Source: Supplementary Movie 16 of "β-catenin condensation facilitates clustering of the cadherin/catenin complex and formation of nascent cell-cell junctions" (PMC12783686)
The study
Β-catenin is a core part of the cadherin adhesion complex and has disordered N- and C-terminal tails. The authors mutate aromatic amino acids in one or both tails and examine how β-catenin is organised at the cell edge and at contacts between cells.

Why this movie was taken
It is one of a set comparing wild-type and tail-mutant β-catenin as new contacts form. The cells are MDCK (dog kidney epithelium) with their own β-catenin knocked out, re-expressing mScarlet-tagged β-catenin with only the C-terminal tail mutated (label: mSc-b-catenin cIDR*). They were seeded sparsely as single cells on collagen-coated glass and filmed live by spinning-disc confocal microscopy. Single panel, one channel: mScarlet-β-catenin intensity in the Fire colour scale (dark blue low, through red and orange to yellow-white high). The printed clock is hours:minutes:seconds, with zero set by the authors at initial contact; it runs from 00:00:00 to 02:24:00 in 49 frames, about 3 min apart. Scale bar 10 µm.

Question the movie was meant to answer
Where is the mutant β-catenin, and how do its distribution and the cells' shapes and contacts change over time?

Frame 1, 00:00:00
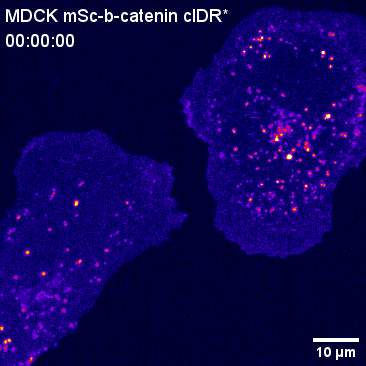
Two MDCK epithelial cells are spread on collagen and are close to meeting. In epithelia generally, β-catenin binds the E-cadherin tail through its armadillo repeats and recruits α-catenin near its N-terminus, which couples adhesion to actin. When lamellipodia touch, cadherins on opposing membranes engage, the complexes cluster, and Rac- and Arp2/3-driven protrusion typically gives way to actomyosin-driven expansion of the junction. The only β-catenin labelled here has its C-terminal tail's aromatic residues mutated. Its armadillo repeats and N-terminal region are unmutated, so cadherin and α-catenin binding should be possible; the test is whether the protein still organises at the free edge and concentrates at a new contact.

At the clock's zero, the cells are still separated by about 6 µm at their closest in this optical plane, though the lower cell extends a pointed protrusion toward its neighbour. Mutant β-catenin is weak and diffuse across the broad, thin lamellae, and most of the free margin has no continuous bright rim. One short stretch of the upper cell's edge is modestly enriched, which could be local clustering or just a ruffle with folded membrane. The strongest signal is in cytoplasmic puncta, many crowded around the upper cell's centre. These are probably endosomal or secretory carriers of cadherin–catenin complexes, although protein aggregates or condensates cannot be excluded without a second marker.

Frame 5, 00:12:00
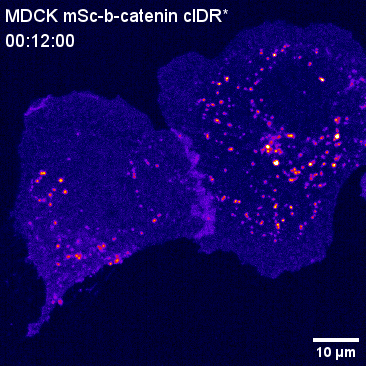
The two cells have met and zipped together an early contact, so C-tail-mutant β-catenin can at least be present along it. Both fronts advance across the last 5–6 µm within 3 minutes until the margins touch, first visible at 00:06:00 as two patches flanking a small gap. The patches then join, and by 00:12:00 a ragged band about 24 µm long has formed, with most of that growth by 00:09:00. Such rapid lengthening probably reflects lamellipodia pushing over or against each other while cadherins engage.

The band is 1–5 µm wide and much dimmer than the puncta, not a sharp junctional line. Its signal is close to the sum of the two lamellae beside it, so stacking alone can account for it and real clustering of the mutant is not yet established.

The lower cell meanwhile retracts its rear into a narrow tail, consistent with actomyosin-driven detachment as it migrates toward its neighbour. The upper cell's enriched edge stretch has faded as that margin extends a lobe, favouring a transient ruffle or cluster there. On the upper cell's far flank, a separate lamella comes and goes across a cell-free gap (00:06:00 and 00:12:00), probably a third cell exploring nearby.

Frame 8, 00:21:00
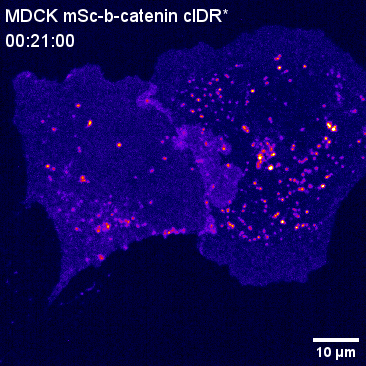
The cells lengthen their contact quickly, then push further across one another without yet forming a sharp junction. The seam grows from about 24 to 35 µm end to end by 00:15:00 as the margins zip up on its upper side, then stops lengthening. By 00:21:00 a rounded lobe up to roughly 9 µm wide reaches into the upper cell's territory. It is probably the lower cell's lamellipodium sliding over or under its neighbour, so protrusion appears not to have been suppressed here.

The lobe's faint, fairly even mutant β-catenin signal strengthens the case for stacked lamellae over junctional clustering. Narrower, modestly enriched stretches beside it could hold some engaged cadherin, but puncta remain much brighter.

The lower cell's tail tip retracts about 8 µm, leaving faint fragments that are probably retraction fibres, while its upper free margin advances. Its puncta rearrange, some lining the concave edge beside the contact, but none can be seen delivering protein to the seam.

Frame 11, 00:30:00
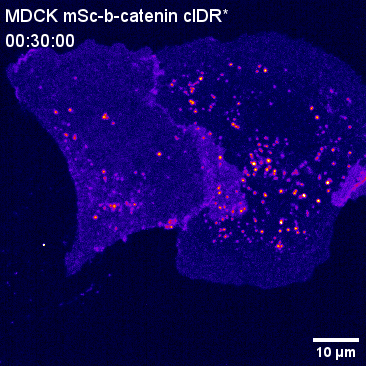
The lower cell is moving as much as adhering: it pushes its upper front forward by about 7 µm while its outer flank draws in by up to 10 µm into a smooth concave arc and its tail shortens by about 7 µm. Actomyosin contraction behind an Arp2/3-driven front probably explains this. The contact travels with it, gaining length at the upper end, where the notch between the cells fills.

There, a folded patch of mutant β-catenin resolves by 00:27:00 into a narrow stretch about 10 µm long, ragged again by 00:30:00. It is the most junction-like segment so far, but only modestly enriched. The middle remains a broad, fairly even band up to 10 µm wide, so the lamellae probably still overlap.

From 00:27:00 a bright patch, later crossed by a brighter streak, appears on the upper cell's far side. A third cell is probably arriving; overlap, folding or higher expression could explain its brightness, so it does not establish mutant clustering.

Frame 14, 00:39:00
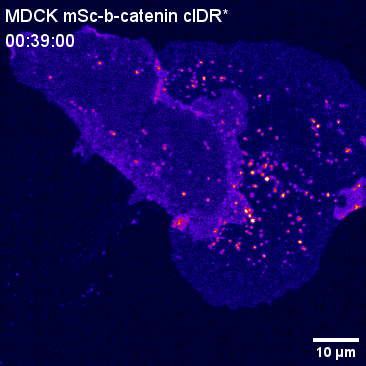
The lower cell lets go of the collagen at its rear. From 00:33:00 its tail collapses, with the rear corner drawing in by about 20 µm in 6 minutes, leaving small spikes and faint retraction fibres. Adhesion release under actomyosin tension would explain this snap.

The contact is being remodelled unevenly. In its middle, the overlap narrows from about 10 to 4 µm, mainly from the lower cell's side, probably as the upper cell's underlying or overlying margin withdraws. New faint lobes spread at either end, so protrusion continues.

Mutant β-catenin brightens along the upper stretch, about 10 µm long, into a narrower, beaded line, the best evidence so far for local junctional enrichment. The puncta at the contact's opposite end gather into a bright patch about 4 µm wide. In MDCK contacts, cadherin plaques form at such ends, but clustered vesicles or folded membrane could look the same.

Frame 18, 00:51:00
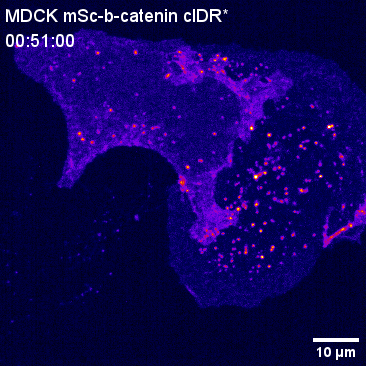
The pair still cannot settle on one straight junction: parts of the contact tighten while others spread. In the middle, the overlap thins by 00:42:00–00:45:00 to a strand 1–2 µm wide, only modestly enriched in mutant β-catenin, and by 00:51:00 just a short piece remains. Beside it, the upper lobe advances about 10 µm, probably by Arp2/3-driven protrusion.

The beaded upper line, my best candidate for junctional enrichment, loosens into a ragged patch up to 8 µm wide, so it was transient. The bright patch at the opposite end shrinks but persists as it shifts about 9 µm with the cell edge, as a load-bearing cadherin cluster might, though vesicles or folds remain possible.

The lower cell's free edge bows inward between that end and a newly extended rear process, suggesting actomyosin tension between two anchors.

At the probable third cell, a broad patch sharpens between 00:48:00 and 00:51:00 into a bright line about 8 µm long. If this is junctional, the mutant can concentrate linearly; a membrane fold is an alternative.

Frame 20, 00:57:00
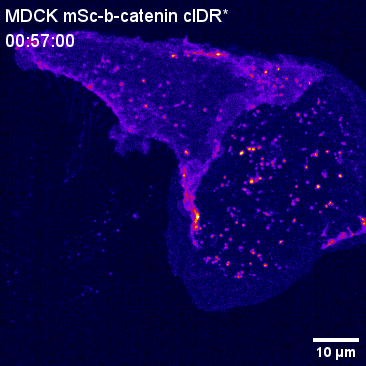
The lower cell contracts strongly, pulling in both its rear and its hold on the neighbour. By 00:54:00 the rear process has snapped back about 20 µm, leaving straight retraction fibres and a taut, slightly enriched margin. Adhesion release under actomyosin tension probably drives this; by 00:57:00 a small ruffled lamella is regrowing from that edge.

At the contact's lower end, the broad lobe collapses over the same minutes into a cord about 18 µm long and mostly 2–3 µm wide. Mutant β-catenin becomes as bright as the puncta in its core, so intense linear accumulation is possible. Tension on engaged cadherins could produce this, but so could bunched membrane or trapped vesicles, especially as the neighbour's thin lamella extends beyond the cord, suggesting a process lying over or under it.

At the opposite end, ragged patches condense into a streak about 11 µm long while the leading lobe advances roughly 7 µm. Mid-contact stays diffuse and rewidens. The probable third-cell line breaks into patches, weakening the case for a stable junction.

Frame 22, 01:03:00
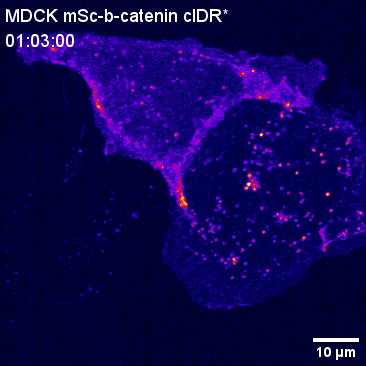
Both cells draw back from their overlap, so the contact compacts. The neighbour withdraws its upper lamella by about 10 µm, leaving probable retraction fibres, while the migrating cell (called "lower" earlier) keeps a lobe there. That lobe looks fainter where the neighbour has left, supporting stacked lamellae as much of the earlier seam signal. Mid-contact narrows to about 3–4 µm, and the 11-µm streak fades to a thin line.

At the opposite end, the cord's tip retracts about 5 µm and its bright core moves with it, ending closer to the neighbour's free margin. A core that stays intact under probable actomyosin pull suggests a cohesive adhesion, though bunched membrane remains possible.

The regrown lamella spreads and ruffles by 01:00:00, then partly collapses. By 01:03:00 mutant β-catenin forms a bright line about 8 µm long on this free edge, with no visible neighbour. Linear brightness therefore need not mean a junction; folding or clustering within one membrane could explain it. The probable third-cell line dims further.

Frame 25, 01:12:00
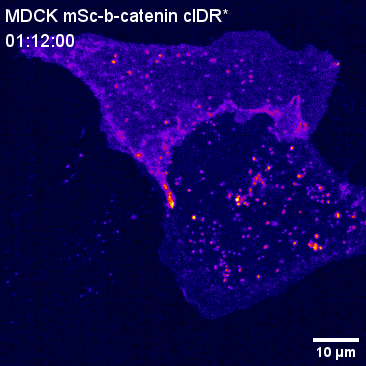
The neighbour gives way and the migrating cell takes over its ground, tightening the upper contact. The neighbour's shoulder withdraws by roughly 10 µm, while its partner's corner lobe advances about 7 µm along it and, from 01:09:00, pushes a new 5-µm bulge from its free edge. As the overlap empties, mutant β-catenin sharpens by 01:09:00 into a smooth arc about 15 µm long and 1–2 µm wide. Engaged cadherins gathering under actomyosin tension would explain this, though a folded lamella edge could too. By 01:12:00 the arc is dimmer and kinked, with a small lobe spreading beyond it, so tightening again does not last.

At the opposite end, the bright core stays intact but shortens from about 8 to 6 µm, marking the contact's tip, as a persistent adhesion plaque might. The free-edge line disperses, favouring a transient fold or cluster.

The far-side line, still short and bright at 01:06:00, is gone by 01:09:00, leaving no cell boundary. Because a separate lamella was seen across a gap there before the overlap began, a third cell has probably let go and left the field, so that contact too did not hold its mutant β-catenin; a fold in the neighbour is the weaker alternative.

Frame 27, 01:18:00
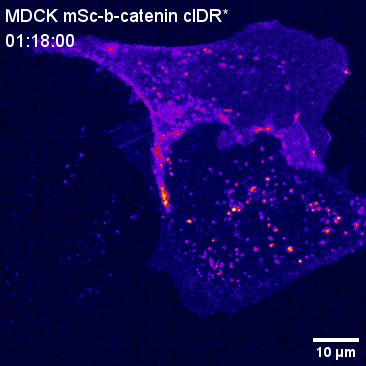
The migrating cell hauls its flank inward while its front keeps pushing, so actomyosin tension probably now pulls against the bright attachment on the neighbour. The flank retracts about 11 µm, mostly after 01:15:00, leaving fine retraction fibres. The base of the cord narrows into a process about 17 µm long, yet its bright core of mutant β-catenin shifts only 1–2 µm. This favours a load-bearing adhesion there, though the core could be attached to collagen or contain bunched membrane.

A faint sheet, probably the neighbour's lamella, now reaches about 8 µm beyond the cord, where the flank had been. This supports an overlapping process rather than an end-to-end junction.

At the opposite end, the corner lobe advances about 8 µm with diffuse signal, consistent with deeper overlap. Between the two ends, the arc breaks by 01:15:00 into separate patches, leaving a brighter streak about 4 µm long beside a spreading lobe. Local enrichment thus recurs without consolidating into a continuous junction.

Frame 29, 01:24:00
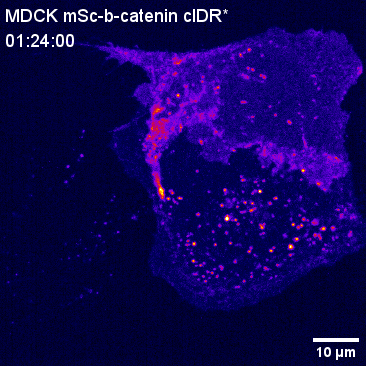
The migrating cell keeps moving as a polarised cell despite its attachment, pulling its rear in while its front advances. Its tail retracts by roughly 15 µm, leaving a thin fibre, and its flank draws in another 5 µm, mostly by 01:21:00. Its front corner meanwhile pushes forward about 5 µm. Rear actomyosin contraction with frontal Arp2/3-driven protrusion probably explains this, so contact has not visibly arrested locomotion.

The front lobe spreads into a continuous overlap about 19 µm long, and a second lobe widens mid-contact. Mutant β-catenin stays diffuse and mottled there. The short streaks at 01:18:00 and 01:21:00 shift and fade by 01:24:00, so enrichment again disperses as lamellae advance.

The cord's bright core moves only 1–2 µm despite the rear's collapse, further supporting an anchor, though it shortens. The cord's base broadens into a bright patch about 12 µm long; with contraction beside it, bunched membrane and cytoplasm are likelier than new adhesion.

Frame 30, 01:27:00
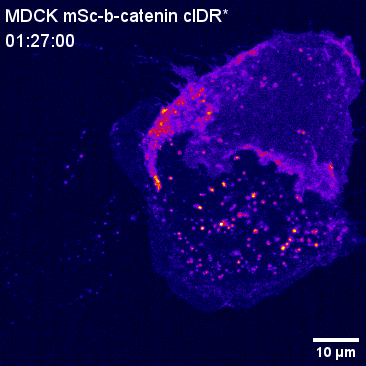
The migrating cell loses its last rear anchorage to collagen and snaps into a compact shape. Within 3 minutes its tail recoils by about 15–20 µm, leaving retraction fibres and a straight, taut margin. Adhesion failure under actomyosin tension would explain this speed. Mottled mutant β-catenin and puncta crowd behind that margin, probably because cytoplasm and slack membrane pile up there.

The cord's bright tip shifts only about 2 µm through this recoil, so its anchor holds, although the neighbour's lamella beneath or above it still permits attachment to either cell or collagen.

Along the contact, scattered patches join into a narrow, curved line about 12 µm long, so mutant β-catenin can again concentrate linearly. Tension on engaged cadherins may help, but a folded edge is possible: similar brightening appears on the cell's taut rear margin and far free edge, where no neighbour is visible. Beside the line, the mid-contact lobe spreads about 4 µm with diffuse signal, so overlap and tightening still coexist.

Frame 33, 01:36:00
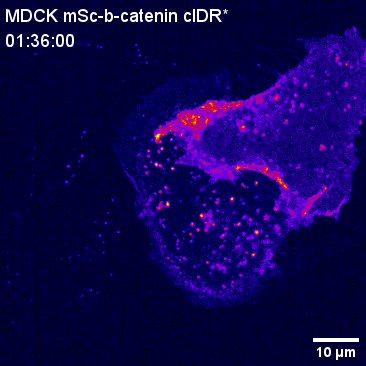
The presumed anchor slips, while the upper contact tightens into its most convincing junction-like line. The cord's bright tip slides about 11 µm toward the migrating cell's body at a fairly steady pace and shrinks to a spot, as the cell's concave flank draws in up to 10 µm, probably under actomyosin tension. I overstated the anchor's stability: it is not a fixed collagen adhesion, though sliding cadherin contact remains possible. The neighbour's faint lamella spreads beyond the retreating flank, confirming that it extends past the cord.

The neighbour also withdraws its opposite flank by nearly 20 µm, fastest between 01:30:00 and 01:33:00. Mutant β-catenin meanwhile brightens along the arc, from a short segment into a line about 13 µm long, rivalling the puncta. It persists to 01:36:00 while shifting about 4 µm with the margin, favouring clustering of engaged cadherins under tension. A folded edge is still possible: similar streaks appear in the migrating cell's advancing corner and free margin.

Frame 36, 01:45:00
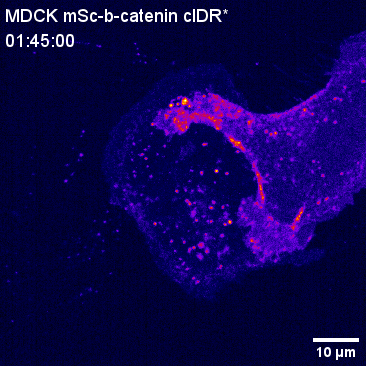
The two cells draw their contact into a single smooth arc, and the junction-like line survives the move. The migrating cell's mid-contact lobe withdraws, mostly between 01:39:00 and 01:42:00, so its inner margin shifts up to about 11 µm and wraps around the neighbour's rounded body, as a contact under actomyosin tension would. Mutant β-catenin breaks into segments but stays enriched as the margin shifts. By 01:45:00 a patch and a 9-µm line, only about 1 µm wide in places, lie along a 16-µm stretch. This lasting enrichment strengthens the case for clustered, engaged cadherins, though an edge fold under tension remains possible.

Overlap persists at both ends. The cord's bright spot slides another 10 µm or so as the process shortens into a blunt, mottled end over or under the neighbour's expanding lamella; bunched membrane is likely. At the other end, the migrating cell's corner lobe spreads about 8 µm with diffuse signal, while a faint protrusion, probably the neighbour's, emerges beyond it from 01:42:00.

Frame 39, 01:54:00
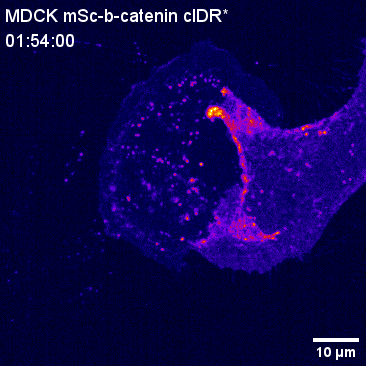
The contact now tightens into its longest continuous junction-like line so far, while the migrating cell reels in its process at one end. Mutant β-catenin segments join by 01:51:00 into an 18-µm line about 1 µm wide, which becomes beaded but largely persists at 01:54:00. It straightens as mid-contact shifts about 4 µm toward the neighbour. Persistence through this remodelling further favours engaged cadherins under tension, so the C-tail mutation apparently does not prevent linear accumulation, although a folded edge is not excluded.

The retracting process shortens by about 12 µm into a very bright, 4-µm knob. It brightens as it shrinks, so compacted membrane and vesicles probably contribute more than new adhesion. The neighbour's thin lamella expands past it.

At the opposite end, the neighbour's lower margin withdraws while the migrating cell spreads a lamella around it, pushing its lobe about 6 µm farther. The streak there swings and shifts by about 5 µm, now bordering the overlap, so it probably marks a lamella edge rather than a mature junction.

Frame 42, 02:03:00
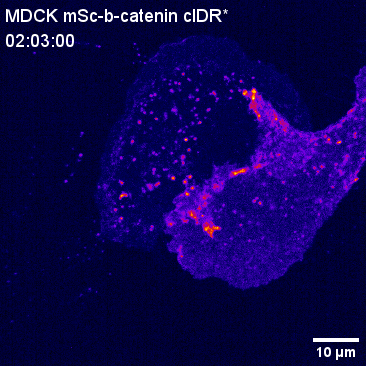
The two cells now swing around each other, and the long junction-like line does not survive the shear. The neighbour shifts upward while the migrating cell spreads its lower front about 7 µm around it, tilting the contact from nearly upright to shallow. Epithelial doublets can rotate like this when polarised protrusion continues against a shared adhesion; that is probably happening here.

Mutant β-catenin remains linear over about 11 µm at 01:57:00, then splits at 02:00:00 into bright segments. By 02:03:00 one piece of about 4 µm remains sharp and bright, with diffuse overlap on both sides and a new small lobe beside it. The mutant therefore still clusters along the contact, but it has not yet held a continuous line through this remodelling.

The process's bright knob slides inward and breaks into streaks by 02:03:00, supporting bunched membrane or vesicles over a cohesive plaque, while the neighbour's lamella advances another 6 µm past it. At the opposite end, the streak travels about 12 µm with the lobe and compacts into a ragged patch, probably a folded or locally clustered lamella edge.

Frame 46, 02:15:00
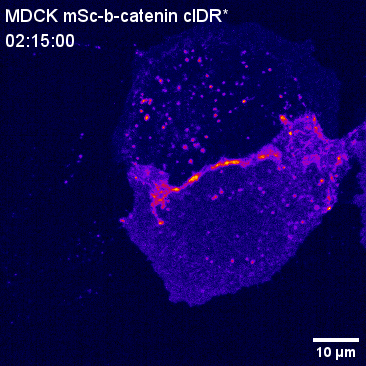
The cells clear most of their mid-contact overlap and pull the margins into the longest, brightest junction-like line yet. As the doublet keeps swinging, the neighbour withdraws its lower corner by over 15 µm while the migrating cell spreads about 10 µm into that side. The overlap is still broad and diffuse at 02:09:00; a cord then tightens from its lower end, and by 02:15:00 mutant β-catenin forms a gently curved line about 26 µm long and 1–2 µm wide. It is roughly four times as bright as the two lamellae beside it added together and far outshines the overlaps at either end, so stacking alone cannot explain it. Engaged cadherins clustering under actomyosin tension is the likelier cause, though folding could contribute. The mutant can therefore consolidate along most of a contact, although durability remains untested.

The ends stay immature. The ragged patch travels about 11 µm with the lobe and opens into a branched web with a 5-µm stalk, probably interdigitating processes or folds. At the other end the blunt process remains mottled, as the neighbour advances about 7 µm past it.

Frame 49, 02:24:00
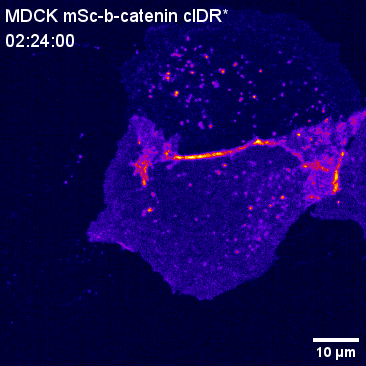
The cells hold and straighten their junction-like line while the doublet keeps rotating, so the mutant's accumulation outlasts the shear this time. Over 9 minutes mutant β-catenin goes from a wavy, beaded line to a smoother one still about 25 µm long, as one end swings roughly 7 µm toward the neighbour. The line brightens by about a quarter, little more than the lamella beside it, so this is mainly maintenance. Actomyosin tension on engaged cadherins would explain it, making a simple fold less likely. The C-tail mutation thus permits strong junctional accumulation, but late: in two wild-type doublets of the same study a bright line spanned most of the contact about 15–30 minutes after touching, against more than two hours here.

Beside the line's swinging end, the branched web travels about 7 µm and its stalk breaks by 02:18:00, leaving a bright spot, while the migrating cell spreads a new lamella outward by 6–8 µm.

At the opposite end, a third cell, already near at 02:15:00, advances onto the migrating cell's flank and overlaps it. A streak about 9 µm long brightens there from 02:18:00, beginning along the flank's edge before extensive overlap, so folding or pre-contact clustering may precede adhesion.

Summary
Β-catenin links cadherins to α-catenin and actin, so protrusion brings membranes together and engaged cadherins can then cluster under actomyosin tension. Here two MDCK cells touched by 00:06:00 and zipped up a contact about 24 µm long by 00:12:00. It was mostly overlapping lamellae whose C-tail-mutant β-catenin signal was close to the sum of the two. For about 75 minutes short enriched stretches formed and dispersed while one cell kept migrating, retracting its tail and pushing its front, probably through rear contraction and frontal actin assembly. A probable third cell overlapped the neighbour's far side from 00:27:00, carried a bright line at 00:51:00, and was gone by 01:09:00. The migrating cell lost its last rear anchorage at 01:27:00. A 13-µm line of mutant β-catenin then appeared by 01:36:00, lengthened to 18 µm by 01:51:00, and broke up by 02:03:00 as the doublet swung round. A stronger line, about 26 µm long, had formed by 02:15:00 and still spanned about 25 µm at 02:24:00, when a third cell overlapped the pair. Overlaps at the contact's ends never resolved.

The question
The mutant is in cytoplasmic puncta, diffusely across lamellae, and only transiently enriched at free edges (00:00:00, 01:03:00). At the contact it starts diffuse and patchy (00:12:00–00:39:00), concentrates intermittently (01:09:00, 01:36:00–01:54:00), and ends as a bright, narrow line about four to five times the summed lamellae (02:15:00–02:24:00). The cells change from spread to elongated and strongly retracting, then broader again around a gently curved contact. The movie answers the descriptive question clearly for this pair. C-tail aromatics are not strictly required for linear accumulation; in other work aromatic residues across both tails contribute to β-catenin condensates (PMC11460698), so the intact N-tail may suffice. Two wild-type movies of the study reached a bright line along most of the contact about 15–30 minutes after touching, against an hour or more for a short, unstable arc here and over two hours for the lasting line. That supports delayed and unstable enrichment, but from few pairs; another C-tail-mutant pair kept overlapping without a single continuous junction to 03:36:00. Without cadherin or membrane markers, folding is not fully excluded.

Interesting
First, the migrating cell circles its neighbour by roughly three-quarters of a turn. One wild-type doublet of the study turned its contact by only about an eighth of a turn in a similar time. This could mean that adhesion holds the pair without stopping polarised migration. I am confident of the motion, not of its cause or its link to the mutation; compare orbiting in more wild-type doublets and after Rac or myosin inhibition.

Second, spots left on the collagen during retraction persist, some in place from about 00:15:00 to 02:24:00. They could be torn retraction fibres or migrasomes carrying catenin; migrasomes form as swellings on retraction fibres and depend on tetraspanins (PMC9950420). Persistence is clear, identity uncertain; label tetraspanin-4, E-cadherin and membrane, then use electron microscopy.

Third, the two cells' diffuse pools diverge. The neighbour's lamella begins slightly brighter than its partner's and falls to about half, while the migrating cell's rises by up to about half. Because one rises, bleaching alone cannot explain this. The neighbour begins with about twice as many detectable puncta in view, but the counts are similar by the end. It may spread thinner, lose β-catenin to degradation, or feed its pool into the junction; focal height and the changing area in view could contribute. Z-stacks, a volume marker, endosome and Golgi markers, photobleaching, and cadherin co-labelling would test this and show whether puncta supply the junction.

